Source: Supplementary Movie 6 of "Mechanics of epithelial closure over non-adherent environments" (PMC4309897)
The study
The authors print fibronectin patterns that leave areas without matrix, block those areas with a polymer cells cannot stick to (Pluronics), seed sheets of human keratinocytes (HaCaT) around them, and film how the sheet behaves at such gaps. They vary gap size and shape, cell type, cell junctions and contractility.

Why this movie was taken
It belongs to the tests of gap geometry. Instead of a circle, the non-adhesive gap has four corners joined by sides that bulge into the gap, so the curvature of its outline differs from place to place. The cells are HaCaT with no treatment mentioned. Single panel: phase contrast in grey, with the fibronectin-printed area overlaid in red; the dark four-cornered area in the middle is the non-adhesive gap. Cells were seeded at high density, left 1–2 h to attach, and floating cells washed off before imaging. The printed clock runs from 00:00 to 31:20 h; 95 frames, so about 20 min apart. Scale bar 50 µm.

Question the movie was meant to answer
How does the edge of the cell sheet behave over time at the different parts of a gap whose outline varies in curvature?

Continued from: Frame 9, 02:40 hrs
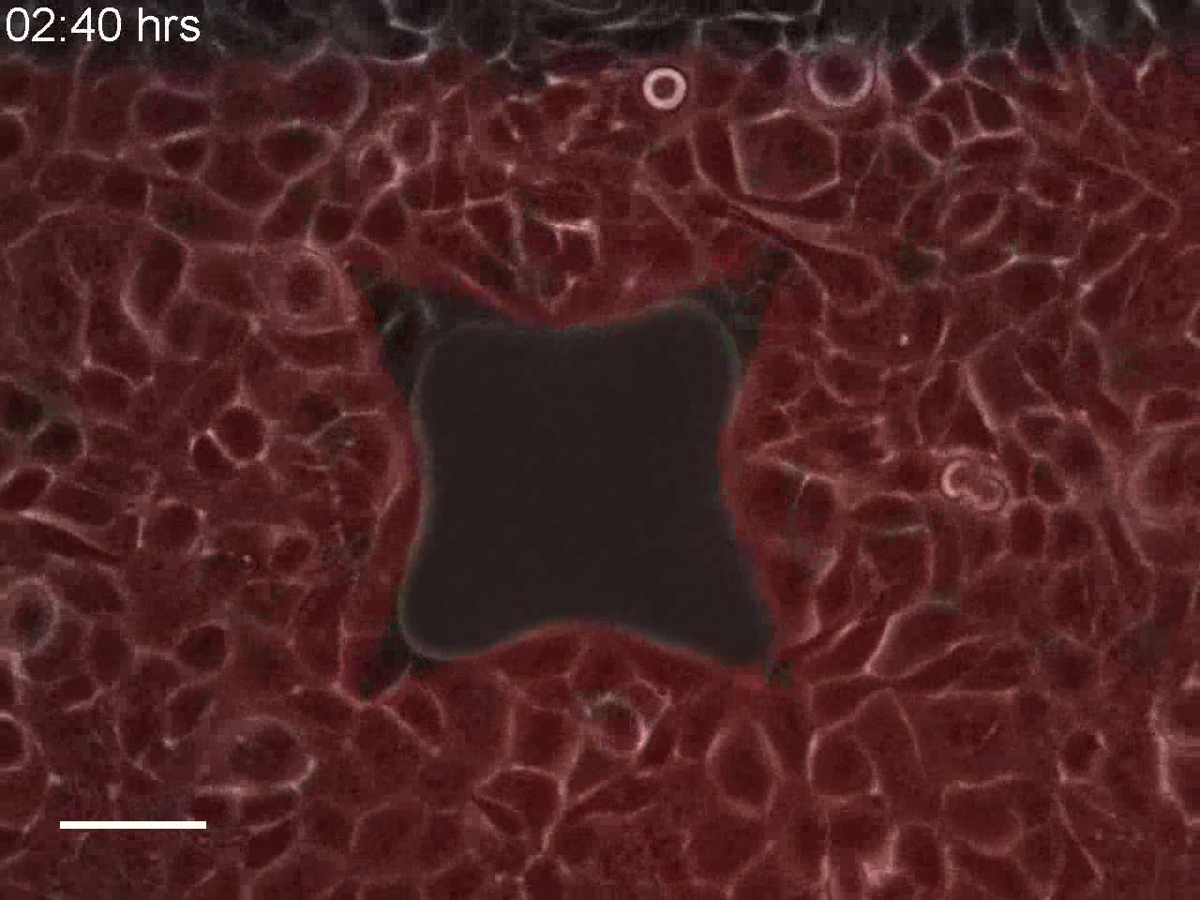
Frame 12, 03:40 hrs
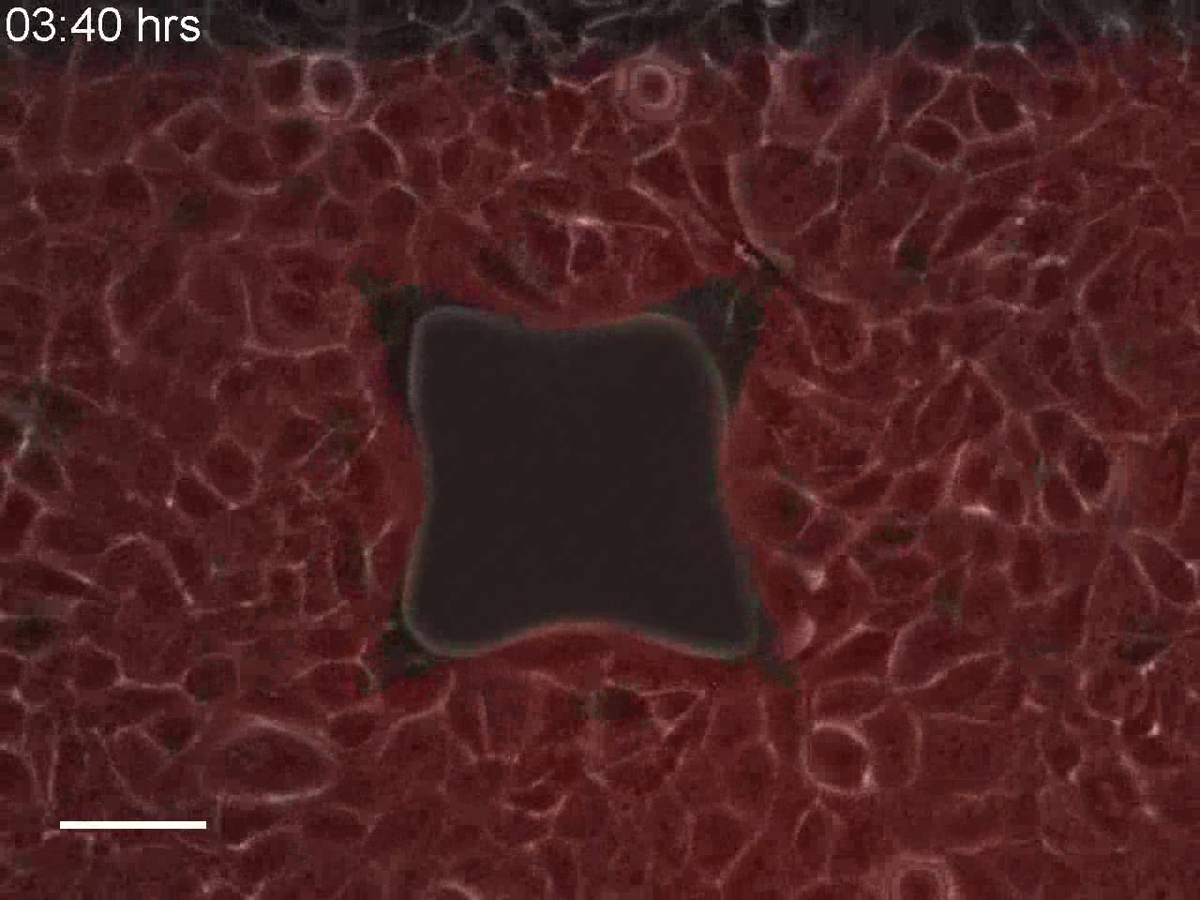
The sheet now bridges all four corners, while its inward-bulging sides remain close to the print. At the lower-right tip, the last sharp corner, the cell edge has rounded and moved about 8 µm over unprinted ground, fastest toward the end of the hour. The cells beside it have packed together, probably giving a new span anchored flanks. The upper-right edge advances about 10 µm and the lower left about 4 µm, but the upper-left edge has slipped back by about 8 µm toward its tip, undoing most of its gain since 01:40. Corner advance is therefore not steady: a suspended margin can yield if its tension, anchorage or pull from the tissue behind changes. The free edge is now a smooth, continuous bright rim, as expected of a taut or thicker margin, though phase halo cannot reveal actin.

The two-lobed cell right of the gap has flattened among small neighbours, compatible with completed division but also with respreading. Elsewhere, cells have newly rounded above the upper-left corner and below the lower-right, possibly entering mitosis.

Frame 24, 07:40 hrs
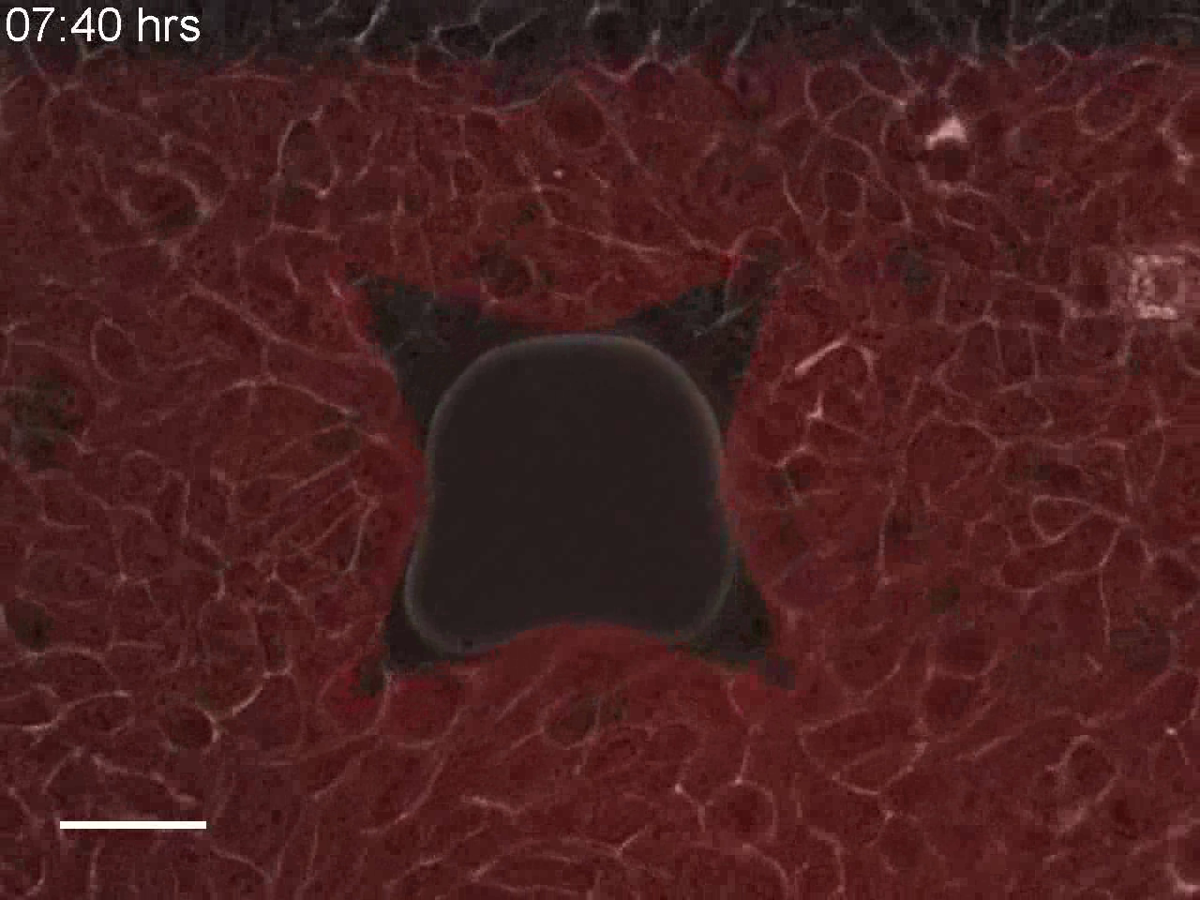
The suspended sheet loosens briefly, then closes from its corners, and the upper end of the gap loses its inward bulge. Between about 04:00 and 05:40 the upper-right edge slides back roughly 8 µm while the upper-left stays near its earlier slipped position, so the gap stops shrinking. After 05:00 the upper-left edge makes the largest advance, over 20 µm, and the upper-right follows after 06:00, recovering its loss and gaining about 10 µm more. Both upper arcs have merged into one smooth arch that has just cleared the print at mid-side. This probably happens because tension along the concave spans pulls the rim into a shared contour, drawing neighbouring cells off the fibronectin edge with it. The lower-right edge moved in steadily by about 15 µm, whereas the lower-left barely advanced.

The lower side still bulges inward, and the left and right flanks remain near the print. Their lack of retreat suggests that integrin anchorage withstands any backward pull. The pattern favours a contractile margin over uniform spreading, though actin remains unseen.

Behind the rim, most cells have flattened, and some left of the gap have elongated toward it, perhaps under its pull. New bright, refractile bodies farther right may be dying or extruding cells.

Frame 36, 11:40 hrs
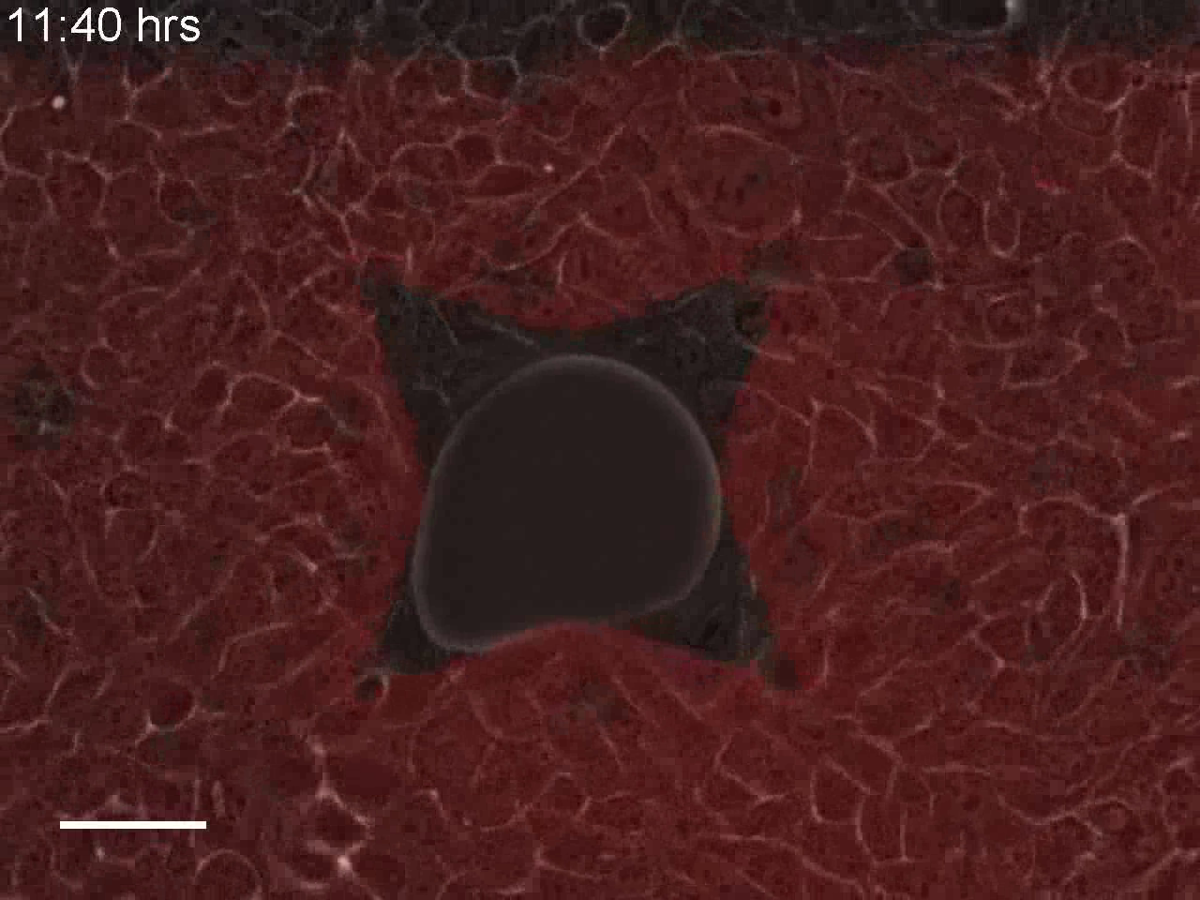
The suspended sheet keeps closing, and its margin is smoothing the gap into a teardrop, losing roughly a fifth of its area. The lower-right edge advances about 12 µm, most of it before 09:40, the upper-left about 11 µm, and the upper-right about 9 µm, mainly after 10:00. The upper arch now stands clearly off the print, with cell borders visible in the tissue behind it, so whole cells are being carried over non-adhesive ground. The upper-right and lower-right arcs have joined around the right flank, as a shared contractile margin would do.

The flanks and inward-bulging lower side stay close to the print, again suggesting that integrin anchorage resists backward pull. The lower-left edge shows little net advance despite being the tightest concave arc, so curvature alone does not set speed; local tension, anchorage or tissue supply probably differs there.

A cell beside that corner rounds up at 08:00-08:20 and is two adjoining profiles by 08:40, a strong division candidate. The rim next to it slips about 5 µm toward the corner as the cell rounds and recovers as it divides, perhaps because a rounding cell pulls on or loosens the margin. The persistent refractile body at far right drifted out of view, consistent with an extruded or loosely attached cell.

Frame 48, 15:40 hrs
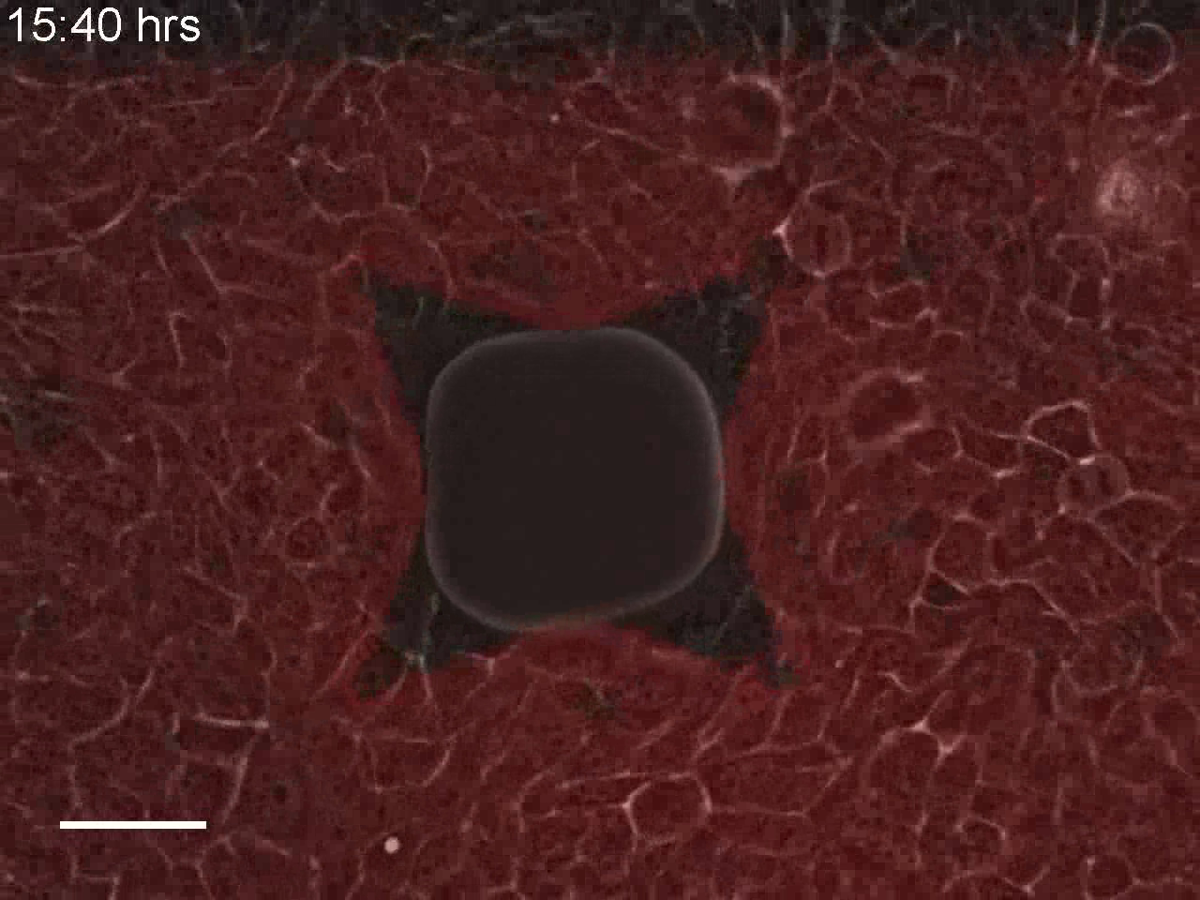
The sheet is redistributing its suspended margin rather than closing: the teardrop gap has become a rounded square, about a tenth larger in area. The lower-left edge first slides some 6 µm toward its corner until 12:40, then advances nearly 20 µm, mostly after 13:40, and flattens the lower side's inward bulge. That weakens my view of this corner as an exception to the curvature rule; its advance was delayed. Meanwhile the upper-left edge makes the largest move, falling back nearly 20 µm, and the upper arch and upper-right edge each lose about 10 µm, mostly after 14:20, so the arch returns to the print. The lower-right edge also yields until 13:20, then more than recovers.

Cells on every side of the gap drift toward its upper end over this interval, by roughly 10 µm below it and 35 µm to its right. The upper margins' retreat and the lower-left advance run the same way, so sheet flow is probably carrying the suspended rim, while a connected and probably contractile margin evens out its curvature between anchored mid-sides. A local loss of contractility or junctional tension could also explain the retreat.

Right of the gap, cells now have brighter borders, and several have rounded, including one with two dark internal bands, a possible dividing cell.

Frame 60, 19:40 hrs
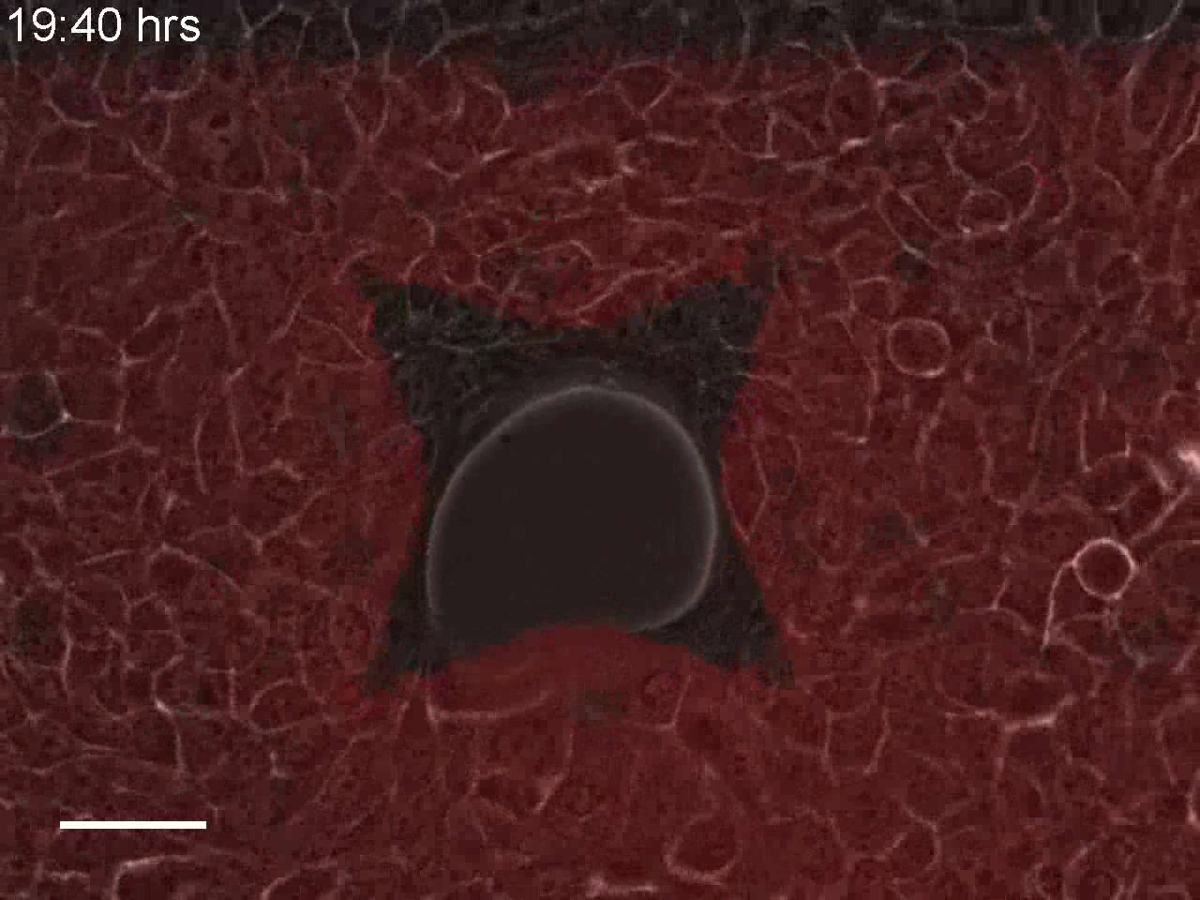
The suspended sheet first tightens the gap, then loses part of that gain. By 17:40 the rim forms a smooth near-circle roughly 85 µm across, with the right margin about 15 µm clear of its print. Thus a bulging side can leave the fibronectin after all, probably because the shared rim has become concave there, so line tension pulls it inward; cells right of the gap also drift about 15 µm toward it, which would help.

The symmetry then breaks. The upper arch advances quickly until 18:20 and holds, about 20 µm past its 15:40 position, with cell borders visible behind it. The lower-right edge falls back about 20 µm, the lower-left about 15 µm, and the right margin nearly to its print, so the lower side follows its inward bulge again and the gap regains about a fifth of its area. The rim looks faint at the lower left, perhaps locally weakened.

From 17:40, tissue on all sides of the gap drifts toward the bottom by 20-30 µm. The upper arch advances with this flow and the lower edges retreat with it, so the moving sheet probably carries the whole suspended rim, helping one margin and opposing the other. The banded cell's fate is unclear; two round cells sit nearby at 17:00, possibly daughters, but one nearby stays round for hours, unlike ordinary mitosis.

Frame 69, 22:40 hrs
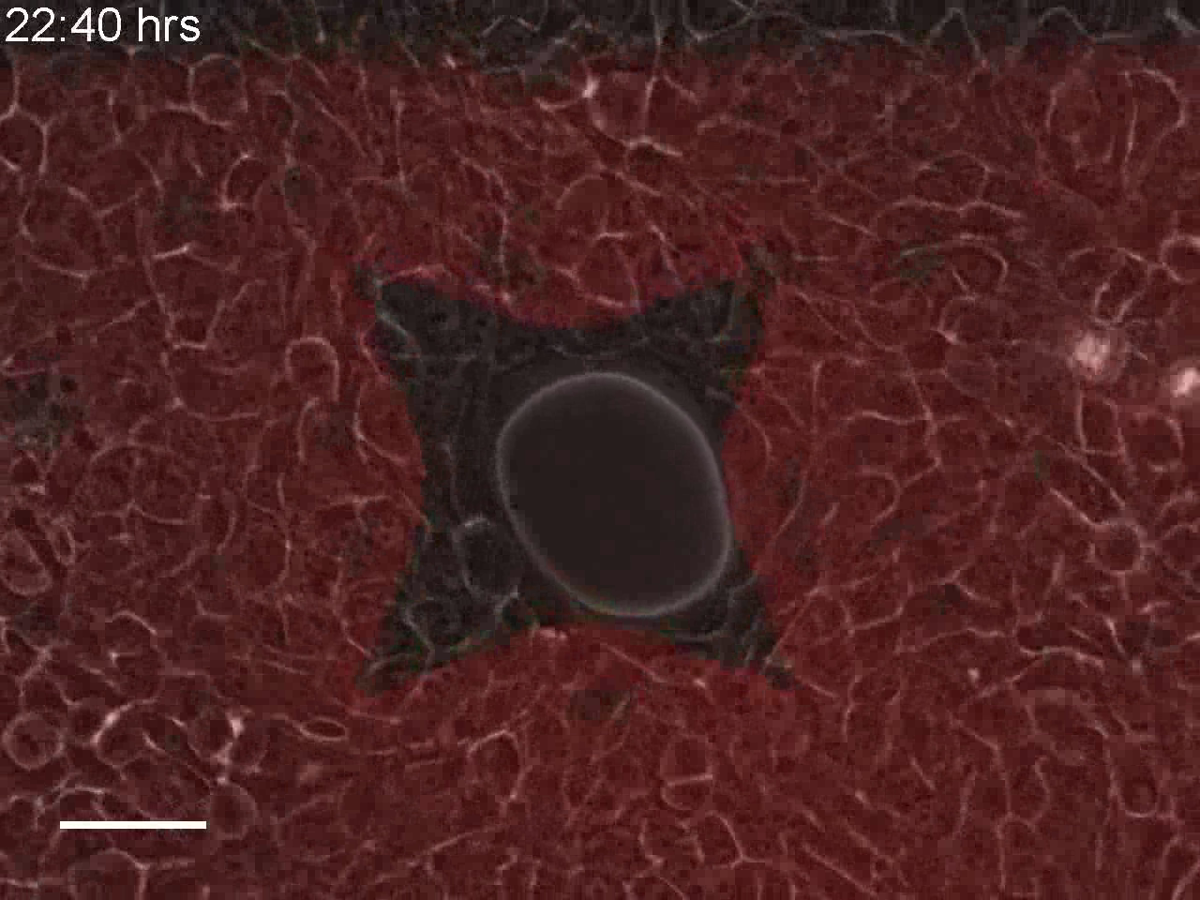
The suspended sheet resumes net closure, cutting the gap's area by roughly a quarter to a third, mainly from the left. The lower-left edge recovers by 20:40 and ends about 40 µm inward of its 19:40 position, lifting the rim off the lower bulge. The left margin now stands about 25 µm clear of its print, with whole cell outlines visible behind it. The earlier slack there was therefore temporary. Once this rim is concave, line tension from a probable actin cable would pull it inward. Tissue supply probably helps: cells on the fibronectin left of the gap drift about 30 µm toward it, a distance similar to the margin's advance.

Progress remains uneven. The lower-right edge flattens inward until 21:40, then yields about 12 µm toward its corner within 20 minutes, while the right margin stays near its print. The gap thus passes from nearly circular to a tilted oval, so local pulling must still compete with the rounding effect of tension.

The tissue's downward drift stops around 21:00 and then reverses on all sides of the gap, suggesting back-and-forth sheet flow that loads the rim differently over time. The long-rounded cell right of the gap finally blends among its neighbours, with no division seen.

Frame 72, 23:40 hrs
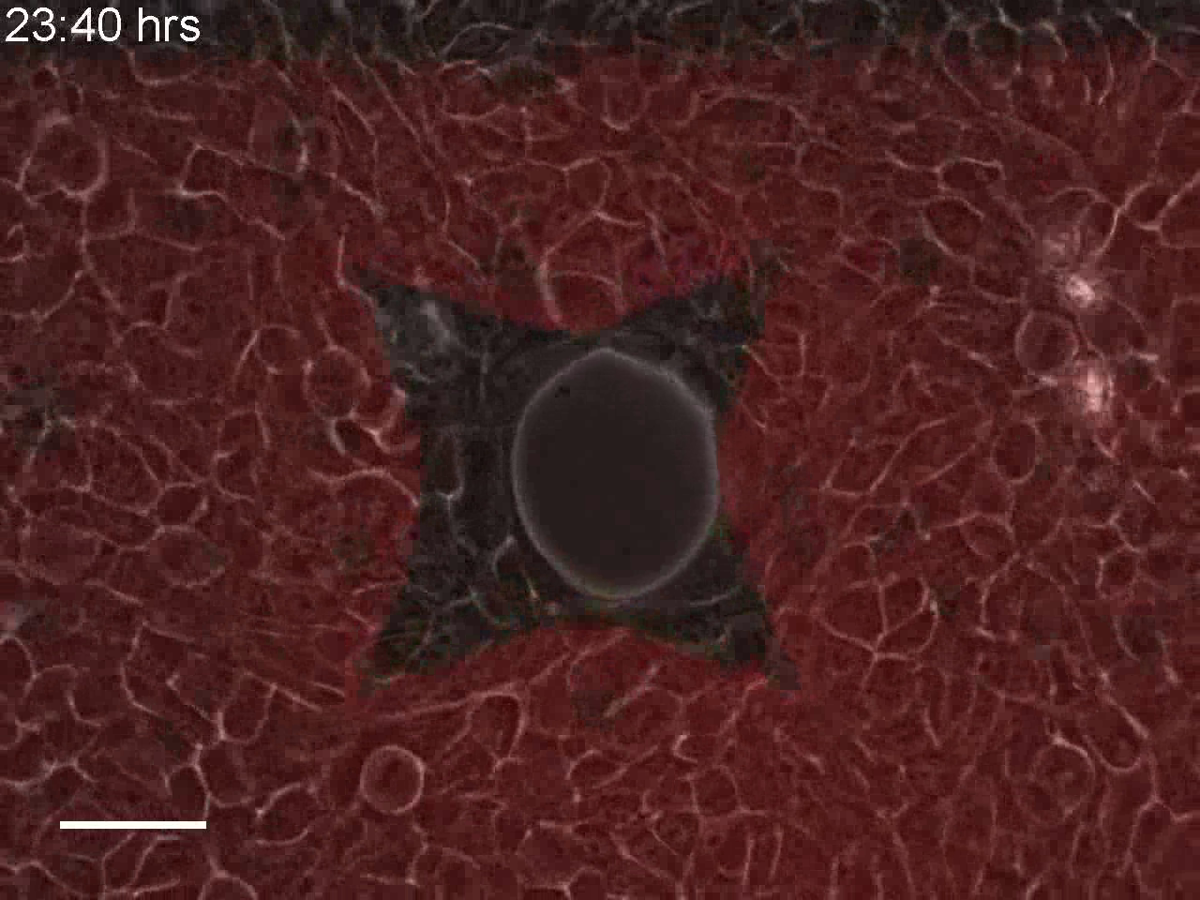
The suspended rim shifts and reshapes more than it closes. The lower-right edge, which had yielded, moves about 10 µm inward and the lower margin lifts about 6 µm further from its print, fastest before 23:00. The left margin gains about 5 µm and stalls after 23:20. Meanwhile the upper arch slips back steadily by about 8 µm toward the mid-side fibronectin, so the tilted oval becomes upright with little net change in area.

Opposite margins therefore move the same way, which contraction of a ring alone would not produce. Cells right of the gap also drift upward, continuing the reversed flow, so the sheet is probably carrying the suspended tissue with it. The arch now has a blunt peak facing the print's bulge, and the rim bends more sharply at the upper right. This suggests local pulling by anchored cells, or uneven cable tension, which the rim has not yet smoothed out.

Below the lower-left corner, a smooth round cell appears by 23:20, possibly entering mitosis; no division is seen.

